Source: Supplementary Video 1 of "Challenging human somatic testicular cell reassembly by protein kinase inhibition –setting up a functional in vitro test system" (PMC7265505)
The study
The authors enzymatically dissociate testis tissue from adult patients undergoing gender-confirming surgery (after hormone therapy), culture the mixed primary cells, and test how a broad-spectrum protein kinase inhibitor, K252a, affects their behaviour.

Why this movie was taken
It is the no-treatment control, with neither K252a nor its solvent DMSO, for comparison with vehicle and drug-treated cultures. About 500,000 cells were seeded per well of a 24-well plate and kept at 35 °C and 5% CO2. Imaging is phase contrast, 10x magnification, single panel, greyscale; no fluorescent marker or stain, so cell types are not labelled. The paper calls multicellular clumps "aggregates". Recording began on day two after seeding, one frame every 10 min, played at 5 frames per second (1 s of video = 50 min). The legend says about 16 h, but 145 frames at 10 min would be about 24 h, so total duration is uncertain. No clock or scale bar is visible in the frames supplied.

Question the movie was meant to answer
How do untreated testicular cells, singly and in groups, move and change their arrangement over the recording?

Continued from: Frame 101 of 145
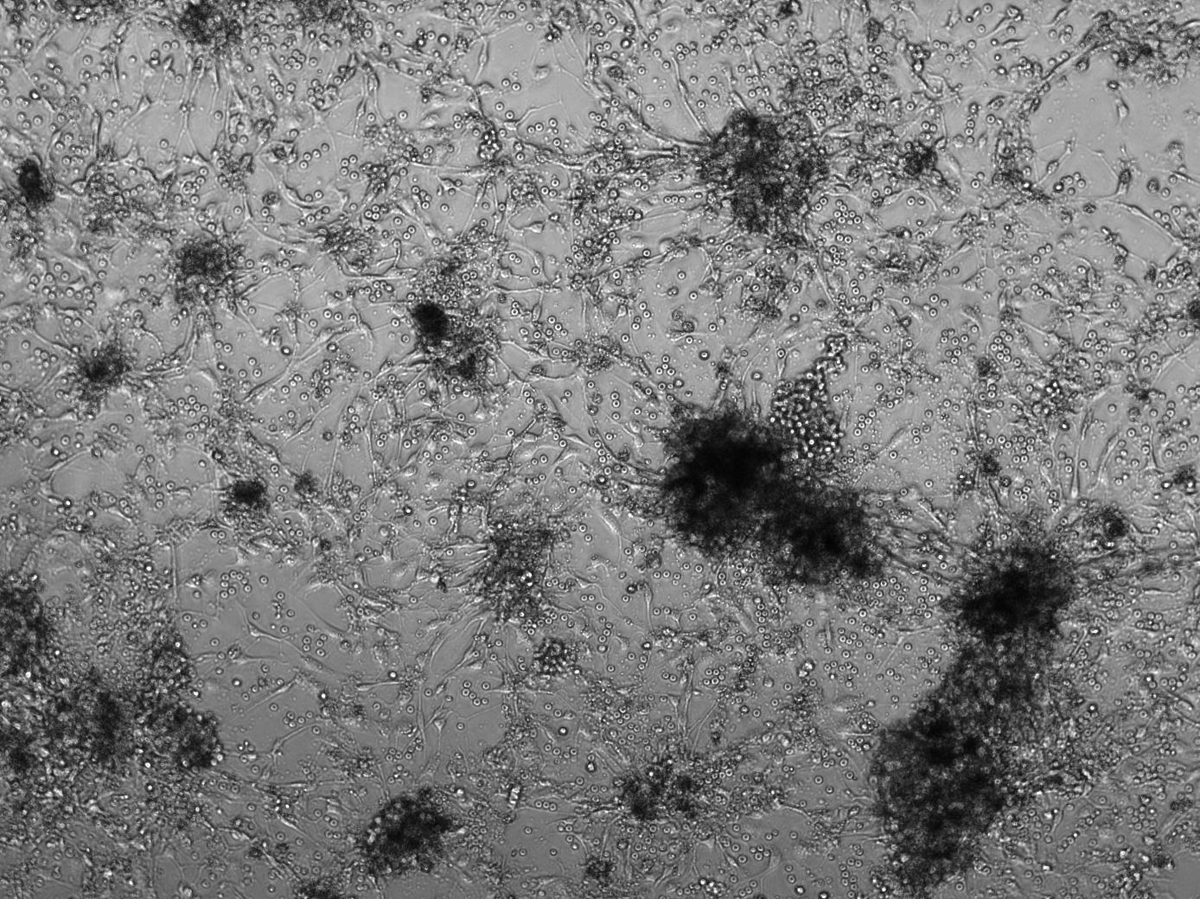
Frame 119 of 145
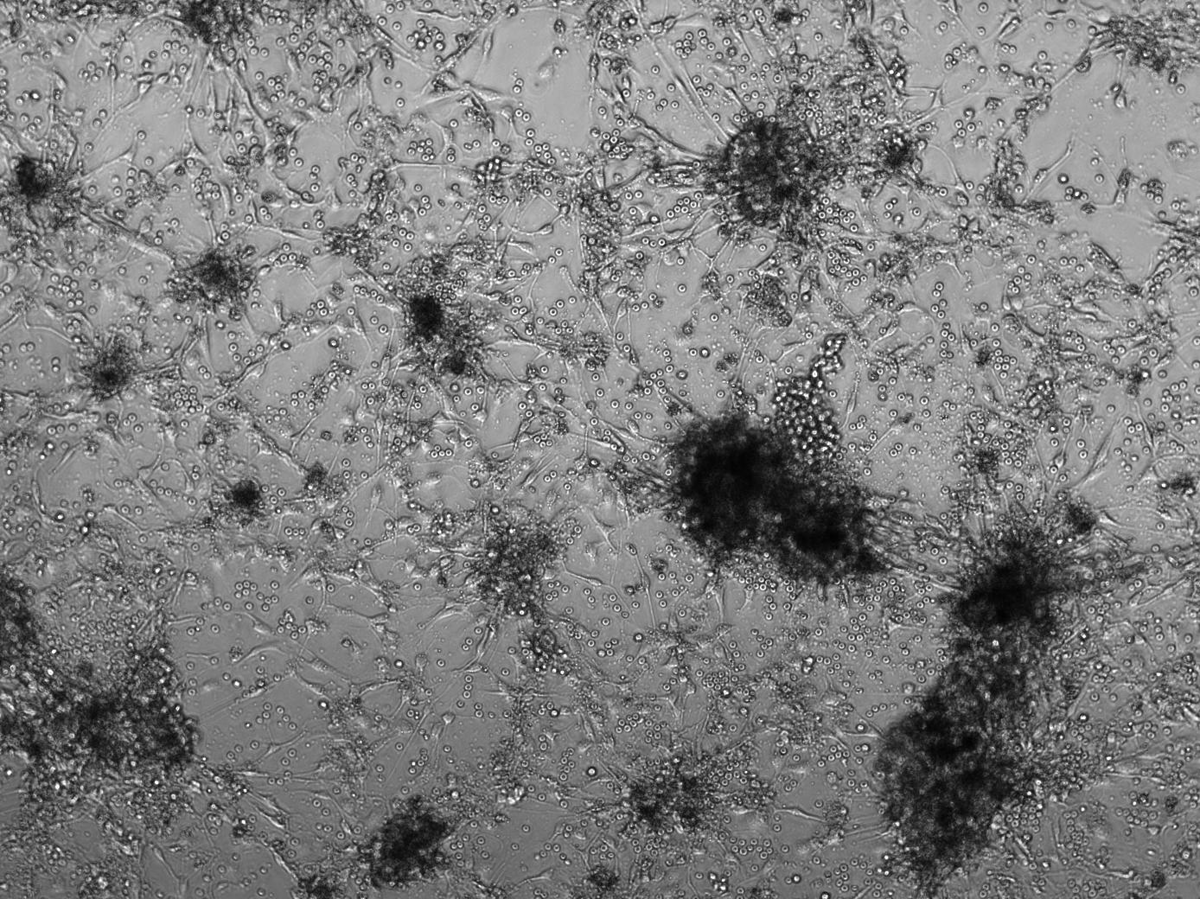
The elongated cells are bundling into longer, straighter strands while small satellites move toward larger aggregates. Over about three hours, the compact clump beside the upper fused mass moves in, its spacing from the mass's centre falling by nearly a fifth, and the mass grows a rim of radiating cells. A small clump beside the head of the lower chain also closes on it. Small bodies probably have fewer substrate anchors, so the same actomyosin pull moves them while the large cores keep nearly the same spacing.

In the upper left, a thick strand joins two clumps mostly in the last hour without bringing them closer, so a link alone does not guarantee fusion; alignment by crawling along shared matrix is an alternative. The separated pair nearby keeps drifting apart, by almost a third over the interval, as the satellite gains its own strand leading away from its former partner.

The lower-left group retracts its margin, exposing barer substrate. In contrast, the central group loses its tight outline as a tail links it to a cluster of round cells, and one lower clump loosens. The round-cell strip stays unmixed.

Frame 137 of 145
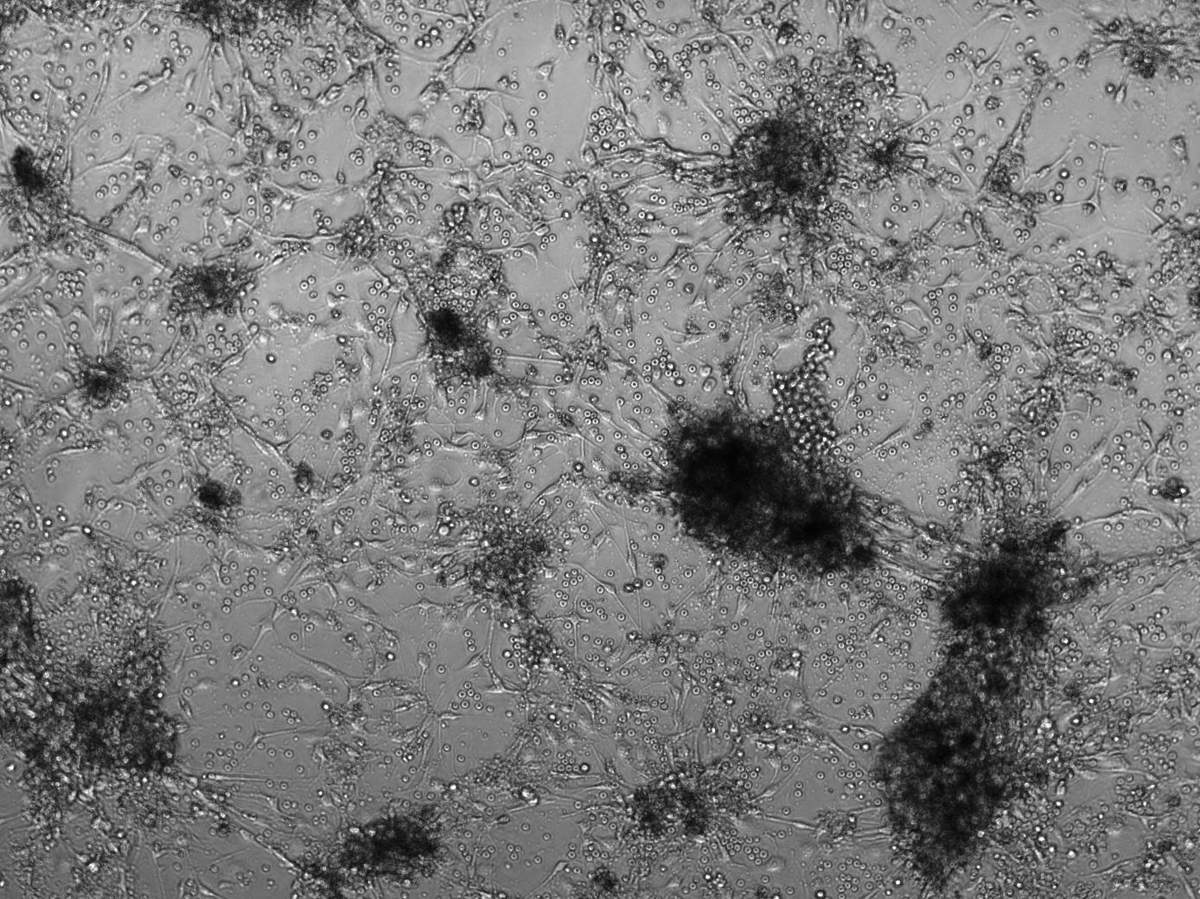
Small clumps keep moving into larger bodies along strands of elongated cells, while the big cores stay put. Over about three hours, the satellite beside the head of the lower chain moves in until it meets the rim, and the one beside the upper fused mass narrows its gap. That mass also gathers cells on its upper flank and thickens its strands on the other side.

The small two-part clump near the middle packs its dense parts together and edges toward the largest aggregate as a straight strand extends from its base. A bottom clump stretches gradually until it nearly meets its small neighbour, along strands from the lower-left group. Actomyosin pulling through adherent, elongated cells would explain these directed moves; collective crawling could contribute.

The separated upper-left pair drifts further apart, by about another quarter, mostly because the compact member moves away from its satellite. The clumps joined by the thick strand still do not approach, so local anchorage or opposing pulls probably determine the outcome. The round-cell strip remains unmixed.

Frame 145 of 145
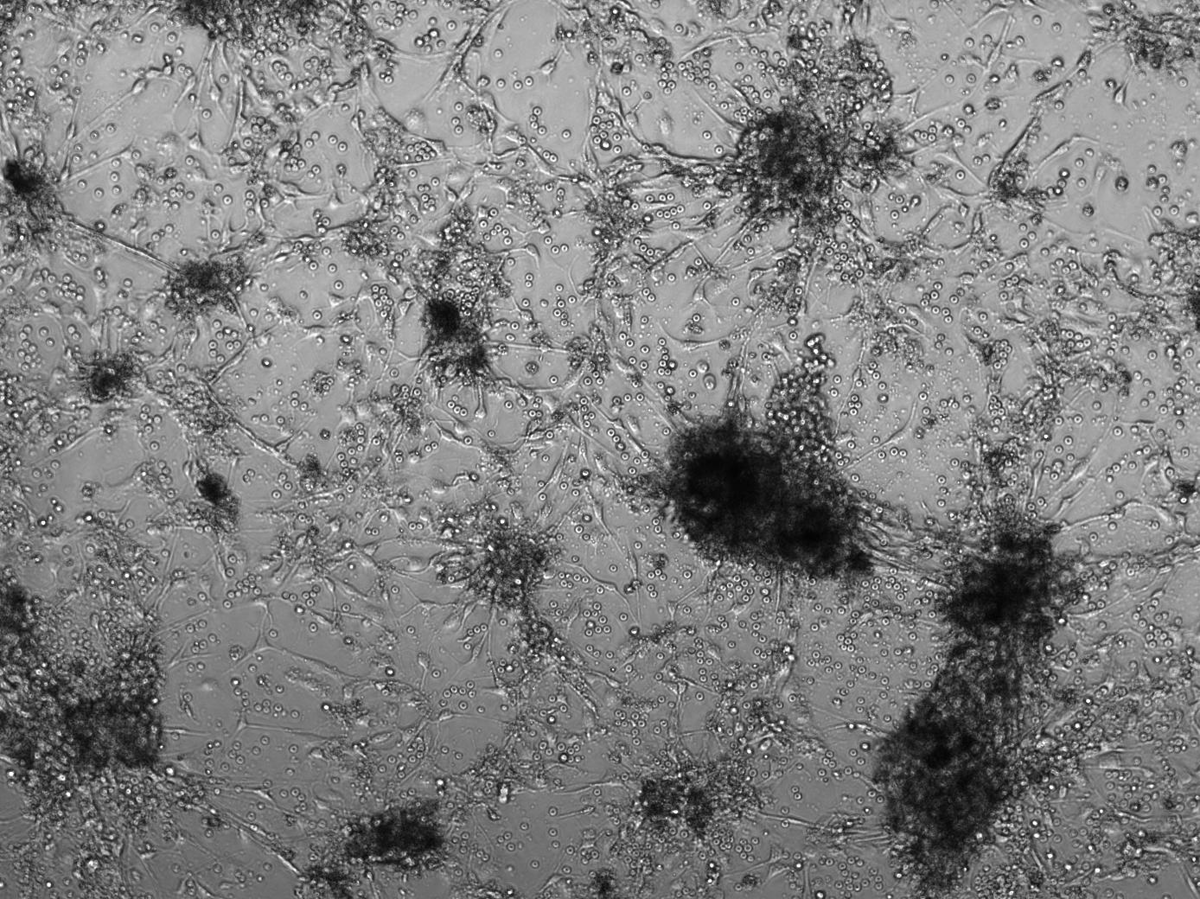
The culture ends in the state it has been approaching: large cores joined by strands of elongated cells, with small bodies merging at their rims. Over about 80 minutes, the satellite at the head of the lower chain blends into its rim, and the one beside the upper fused mass closes more of its gap and almost merges. Next to that mass, a spread group of elongated cells gathers into a small clump. The spur at the outer side of the largest aggregate, already continuous with its rim, changes little. Actomyosin pulling through adhesions remains the likeliest cause of the merging, with crawling possible.

The lower-left group retracts its margin slightly. The two-part clump does not continue toward the largest aggregate, so that earlier approach was not sustained. The separated upper-left pair moves slightly further apart, and the compact member extends a tail late on. The round-cell strip shortens a little but remains distinct.

Untreated cells therefore gather by local pulling and fusion, with some links loosening or being lost, rather than all converging into one mass.

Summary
Mixed testicular cells, stripped of tubule architecture, reorganise by local adhesion and pulling. Elongated, spread cells link the aggregates; their actomyosin and cadherin-type adhesions probably supply the force, though crawling could contribute and no molecule is labelled. Times assume 10 min per frame, giving about 24 h. The companion recordings (263 frames, stated as 44 h) fit that interval, so the legend's 16 h is probably an error.

From 0 to about 7.5 h (frames 1–46), the large aggregates mostly tighten individually, with lobes of the largest drawn into its core, while the upper aggregate already closes about a fifth of its distance to the radiating clump. By about 12 h (frame 72) the largest and its middle neighbour have joined through a thickening bridge, with the largest moving more in the early approach. By about 15 h (frame 90) the upper pair has fused, then compacts. From about 12 h onward bare substrate opens between groups; elongated cells form straighter strands and small satellites move into larger bodies until about 24 h (frame 145). The fused mass and the lower chain hold their spacing, probably through anchorage or balanced pulls. Some clumps loosen, and one link is lost around 15 h.

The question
The movie answers this clearly for groups but only partly for single cells. Untreated aggregates compact, neighbours approach and fuse (1–72 for the largest pair, about 12–81 for the upper pair, which then compacts), and satellites join bigger bodies (101–145). Gathering is local and uneven: some clumps loosen, one pair separates (from about frame 92), and the large bodies remain apart at the end. The legend describes coalescence into round cords. These frames show coalescence, but not whether the fused bodies have testis-cord structure; the thin strands between them are bundles of elongated cells, not cords.

Elongated cells go from a patchy layer to aligned strands between aggregates (compare 1 with 119 and 145). Many round cells remain scattered. Individual paths are hard to follow at 10-min intervals in this crowded layer, and cell types are unknown.

Beside the companion movies, this well moves most. Over the same number of frames, the typical net local shift here is about twice that in the vehicle well, four times that at 500 nM K252a and seven times that at 5 µM. This ordering fits kinase dependence, but it is one field per condition, and the vehicle well is already quieter than this one. The drug effect must therefore be judged against vehicle.

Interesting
1. The round-cell cluster stays attached to the largest aggregate throughout, changing shape without mixing. It could be a different cell type with different adhesion, or dying cells. In re-aggregates of neonatal mouse testis, interstitial and peritubular cell types sort into separate layers [PMC5708723], so sorting is plausible. Its persistence is certain; the cause is not. Staining for DDX4 (germ), SOX9 (Sertoli), INSL3 (Leydig), cadherins and a viability dye would test this.

2. The largest pair joins by about 12 h, then rounds only slowly: its cores come about 15% closer over the next 12 h, and it goes from about 1.7 to 1.4 times as long as wide by frame 128. Fusion slows sharply but does not stop. Matrix, jammed cells or anchored strands may resist it; I am confident of the slowing, not of the reason. Cutting the strands by laser, or repeating on non-adhesive substrate, would separate the causes.

3. Similar-looking links end differently: one strand frays within about 40 min and its clumps then drift to more than twice their spacing by the end, while a thick upper-left strand persists without drawing its clumps closer. The slow parting without large recoil leaves it open whether the first strand broke under load or its cells let go. Strands may be contractile cells or matrix tracks; this is a guess. Staining for ACTA2, fibronectin and collagen, plus laser recoil with and without blebbistatin, would distinguish them.

